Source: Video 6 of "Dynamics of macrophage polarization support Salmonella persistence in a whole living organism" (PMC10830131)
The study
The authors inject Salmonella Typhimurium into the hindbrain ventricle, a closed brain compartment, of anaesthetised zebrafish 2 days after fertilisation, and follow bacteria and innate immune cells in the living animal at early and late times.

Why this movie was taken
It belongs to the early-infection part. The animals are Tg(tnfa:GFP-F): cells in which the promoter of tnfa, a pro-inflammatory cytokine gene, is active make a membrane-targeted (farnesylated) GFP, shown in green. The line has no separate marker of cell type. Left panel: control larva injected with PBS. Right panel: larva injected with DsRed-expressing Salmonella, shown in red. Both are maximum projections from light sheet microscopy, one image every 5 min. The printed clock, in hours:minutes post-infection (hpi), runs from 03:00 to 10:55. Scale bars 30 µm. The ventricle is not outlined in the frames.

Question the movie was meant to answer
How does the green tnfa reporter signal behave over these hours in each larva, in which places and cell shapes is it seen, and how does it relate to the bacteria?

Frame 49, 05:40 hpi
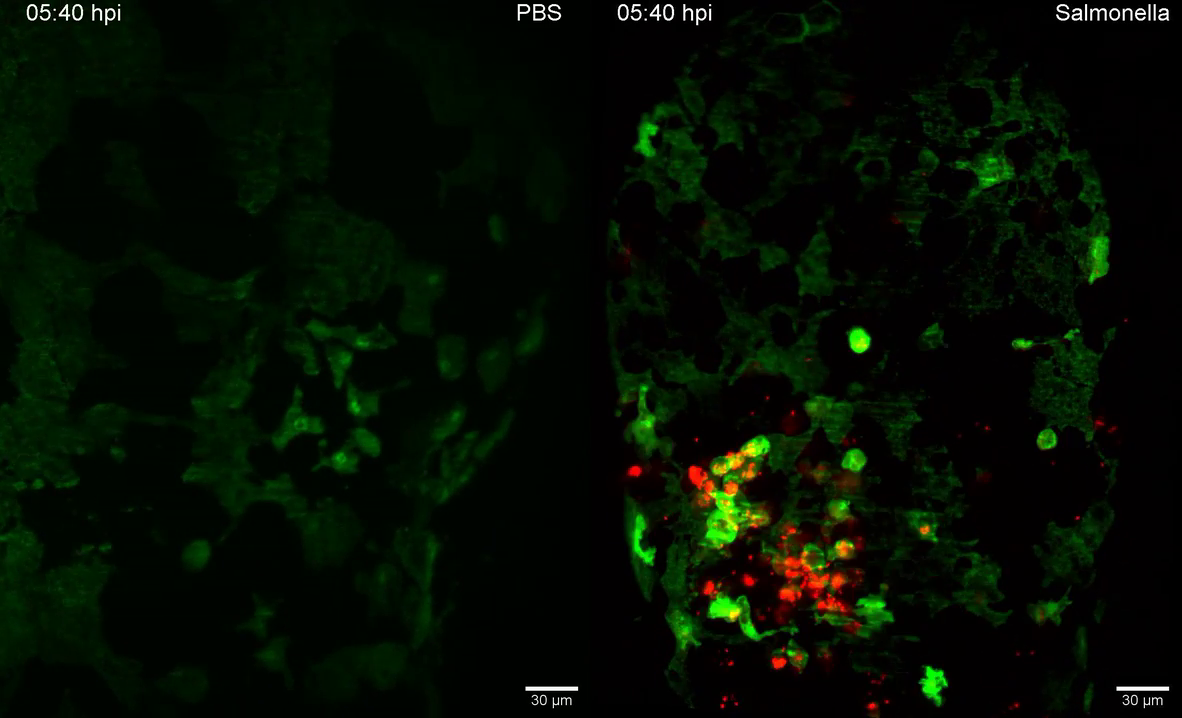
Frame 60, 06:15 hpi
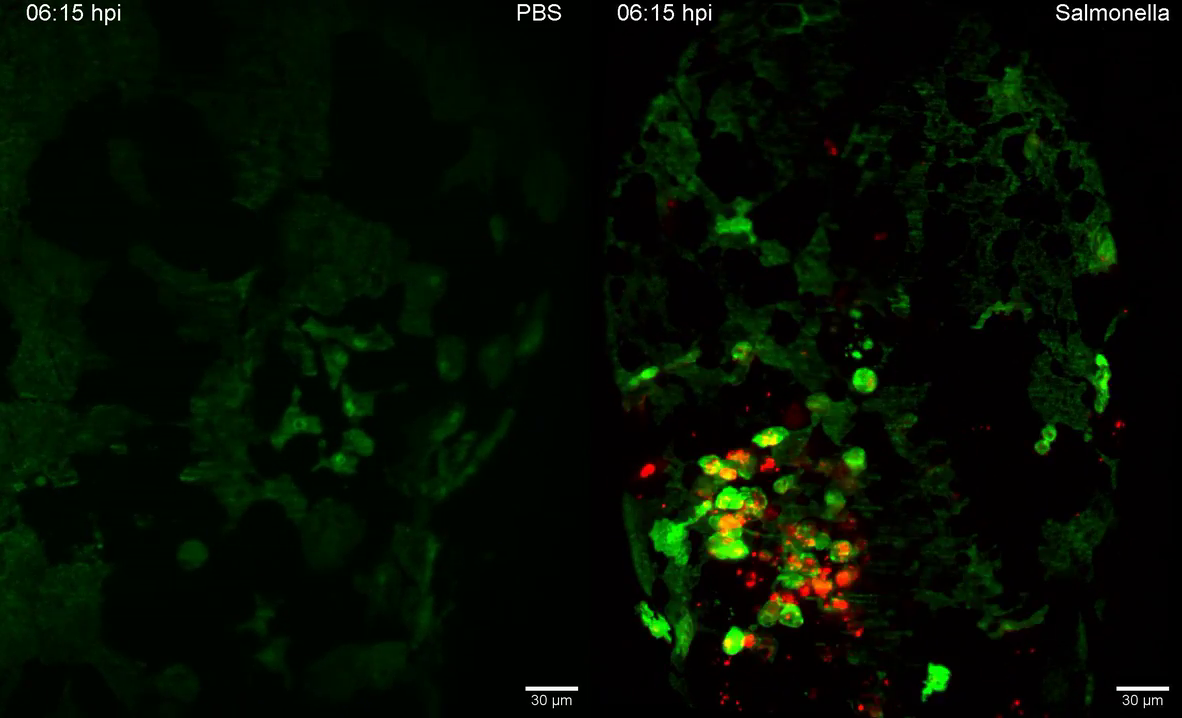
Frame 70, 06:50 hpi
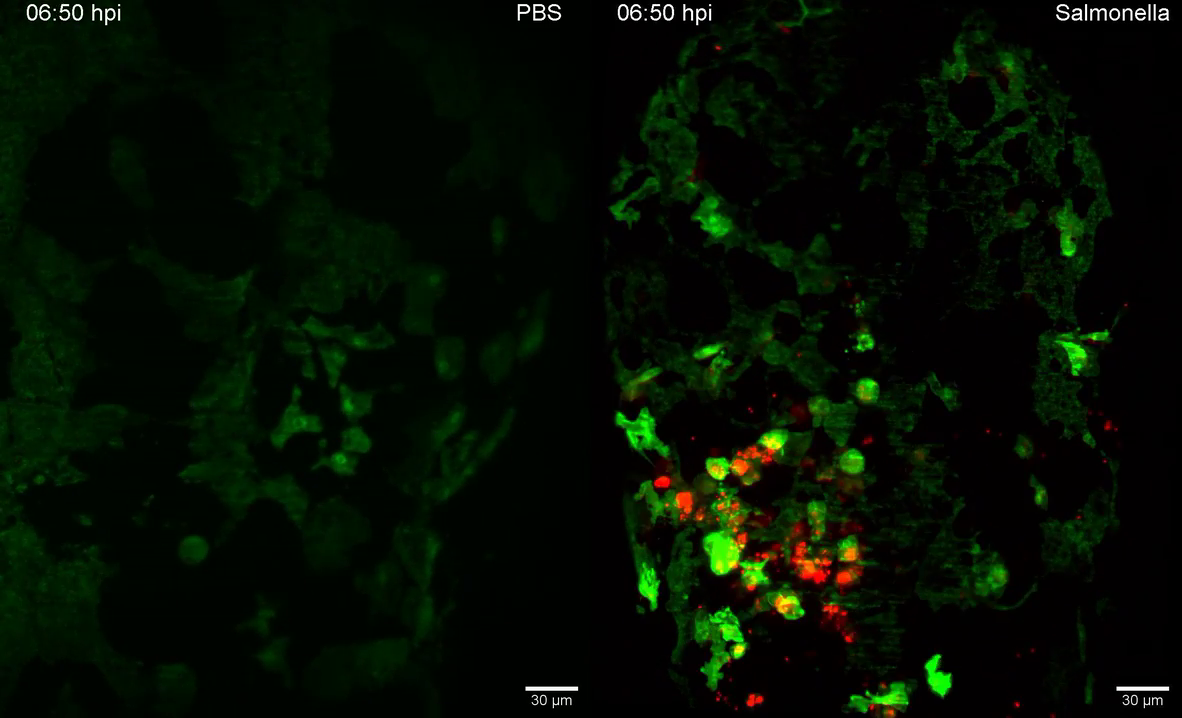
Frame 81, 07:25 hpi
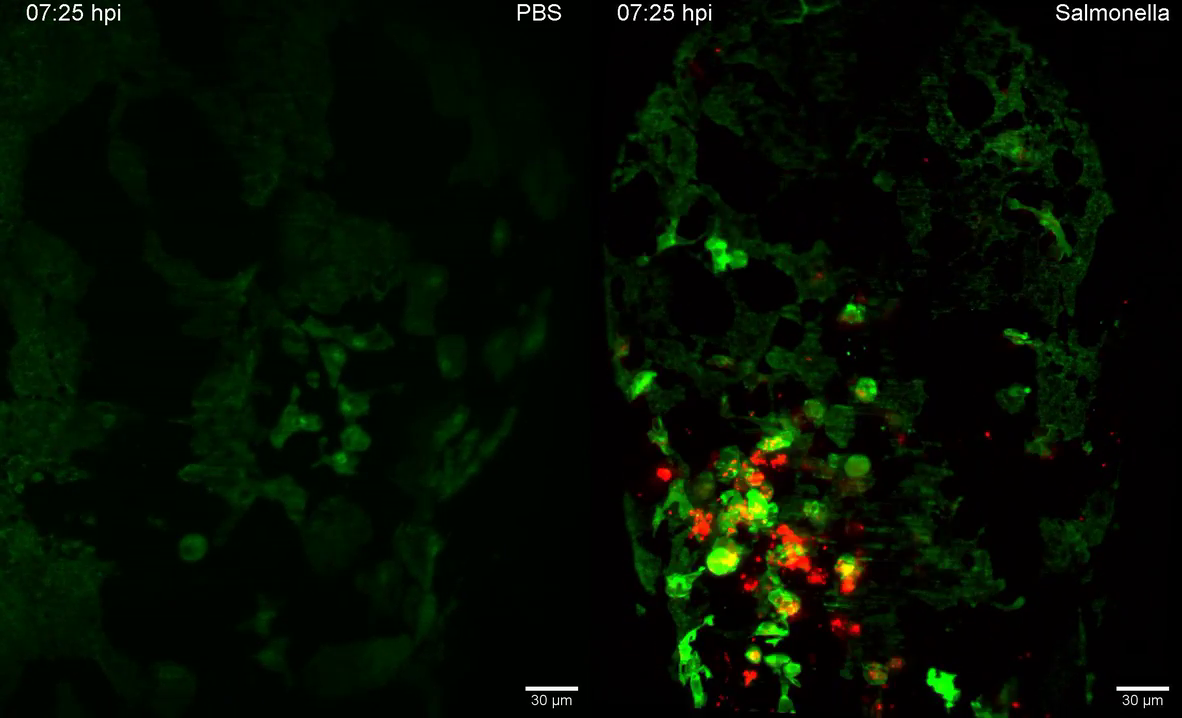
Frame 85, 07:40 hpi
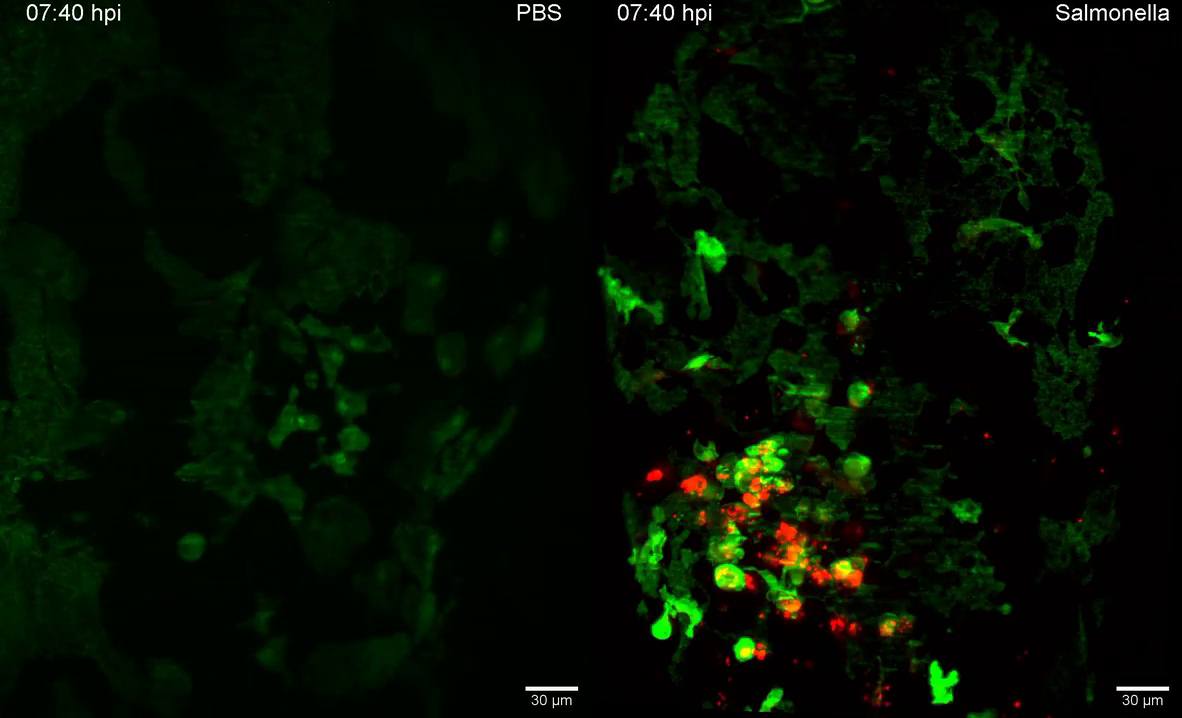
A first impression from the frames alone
A very bright tnfa reporter cell with little DsRed stops travelling and holds one site for over five hours. Seen: this cell becomes very bright by about 04:20 and crawls. From about 05:20 to 10:55 it changes shape but stays at essentially one place, while other bright, DsRed-poor cells travel tens of µm in minutes. It never shows an obvious bacterial load. Inference: strong tnfa promoter activity is not tied to load or to patrolling. The cell could be anchored to a vessel, a nerve or the ventricle wall, be guarding a site such as the injection track, or be holding unlabelled debris or DsRed-negative bacteria. Such a sentinel-like state is not explained by the background.

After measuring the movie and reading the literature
Bright immune cell parks for five hours
In one infected fish larva, one very bright inflammatory-reporter cell stayed in one spot for over five hours while still changing shape, a single long example of the slow movement already described for such cells.

In one infected larva, one bright tnfa-reporter cell near the hind edge of the field stays at one place from about 05:35 to 10:55. What cannot be tested comes first: there is no macrophage marker, no depth, no landmark and no second larva at this time resolution. The cell's lineage, the cause of its stop and any sentinel role are therefore open.

The stop itself is real. Over the parked phase the cell links unbroken, with a median step of 2.7 um and a maximum radius of 9.8 um. Against a red speck beside it, it stays within 7.7 um and creeps about 5 um tailward. Its outline keeps changing, more than in rounded static cells and less than in patrolling ones. It is the only one of 13 DsRed-poor tracks of an hour or more that stayed within 10 um. Rounded bright cells in and near the bacterial mass also stay put for hours, so stillness alone is not special. The preceding crawl is less secure: the object dims at 04:25-04:35 and takes a one-diameter step while another cell passes at 05:15-05:20.

The reader's statement about load needs amending. Before parking, the bright object overlapped a red, partly punctate signal, which later faded in mean intensity, while a free speck did not fade. This would fit a few ingested bacteria being lost. Three measurements weaken that reading: early displaced controls near red neighbours reach the same brightness, the cell enlarges so that total red falls less than mean red, and small red peaks recur at 08:30 and 09:05.

The ordinary explanation is strongest. The same reporter line showed tnfa-positive macrophages moving at 0.32 um/min against 1.09 for negative ones at fin wounds; this cell moves at 0.55. The source paper reports tnfa in macrophages with and without bacteria, and slower infected than bystander macrophages at 1 hpi. In Video 1 a macrophage with a small load dwells for about 100 min. Against a simple rule, 12 of 13 DsRed-poor and 9 of 10 DsRed-rich tracks were not confined within 10 um, so neither reporter signal nor load predicts parking here.

The paper shows such a cell at the lower edge of two panels of Figure 6-figure supplement 1A without comment, and measures motility only at 1 hpi and 4 dpi. What is left as new is one five-hour dwell by one cell: real, but a new case of a known kind.

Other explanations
1) Sentinel or anchored cell at needle track, vessel, nerve or wall, about 15%. FOR: it holds one site while other cells pass. AGAINST: no landmark is visible; it creeps about 5 um relative to the fiducial. Untested.
2) Cell full of debris, or of unlabelled or digested bacteria, about 12%. FOR: mean interior red falls; storage-laden zebrafish macrophages migrate poorly (abstract only, PMC4819607). AGAINST: no debris seen; early displaced controls near red neighbours are as bright; total red falls less than mean red.
3) Successive cells on one spot, about 3% for the parked phase (steps at most 9.5 um); a swap before 05:20 is more possible (dim images and a passing cell).
4) Drift, mounting or edge artefact, about 3%. AGAINST: fiducial-corrected confinement. FOR: late clipping by the field edge.
5) Dead or fixed bright object, about 2%. AGAINST: IoU 0.62.

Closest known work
Nearest, opened: PMC4521581. Same: tnfa:GFP-F reporter, rounded protrusive tnfa+ macrophages, low speed (0.32 vs 1.09 um/min). Differs: fin wound at 18-24 h. Left as new: one five-hour dwell in early Salmonella hindbrain infection.
PMC10830131 (source, opened in passages). Same: tnfa with and without bacteria; infected macrophages slower than bystanders at 1 hpi. Differs: no motility measured at 5-11 hpi.
PMC4819607 (abstract only). Same: macrophages with undigested material migrate poorly. Differs: mutant, mycobacterial.
PMC5946803 (abstract only). Same: migratory macrophages become sessile. Differs: tumour.

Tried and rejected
Drift as cause: rejected with a local fiducial; global registration was noisy and not relied on. DsRed bleaching as cause of red loss: not supported. Displaced-mask control for red: median low at 2-3, but early maxima of 31 equal the cell, so it does not prove ingestion. Compression speckle at cell edges: eroded interiors used. Strict uniqueness: rejected, rounded cells in and near the mass also dwell, one for 69 images within 8 um. Nearest-neighbour tracks of other cells contain link errors: the rounded cell with a long dwell in a check shows that confinement counts in a check (4 of 28 tracks within 10 um) depend on whole-track radius. Video 3 crowd linkage unreliable, PBS half failed on memory; Video 8 PBS scale bar misdetected; neither is used.

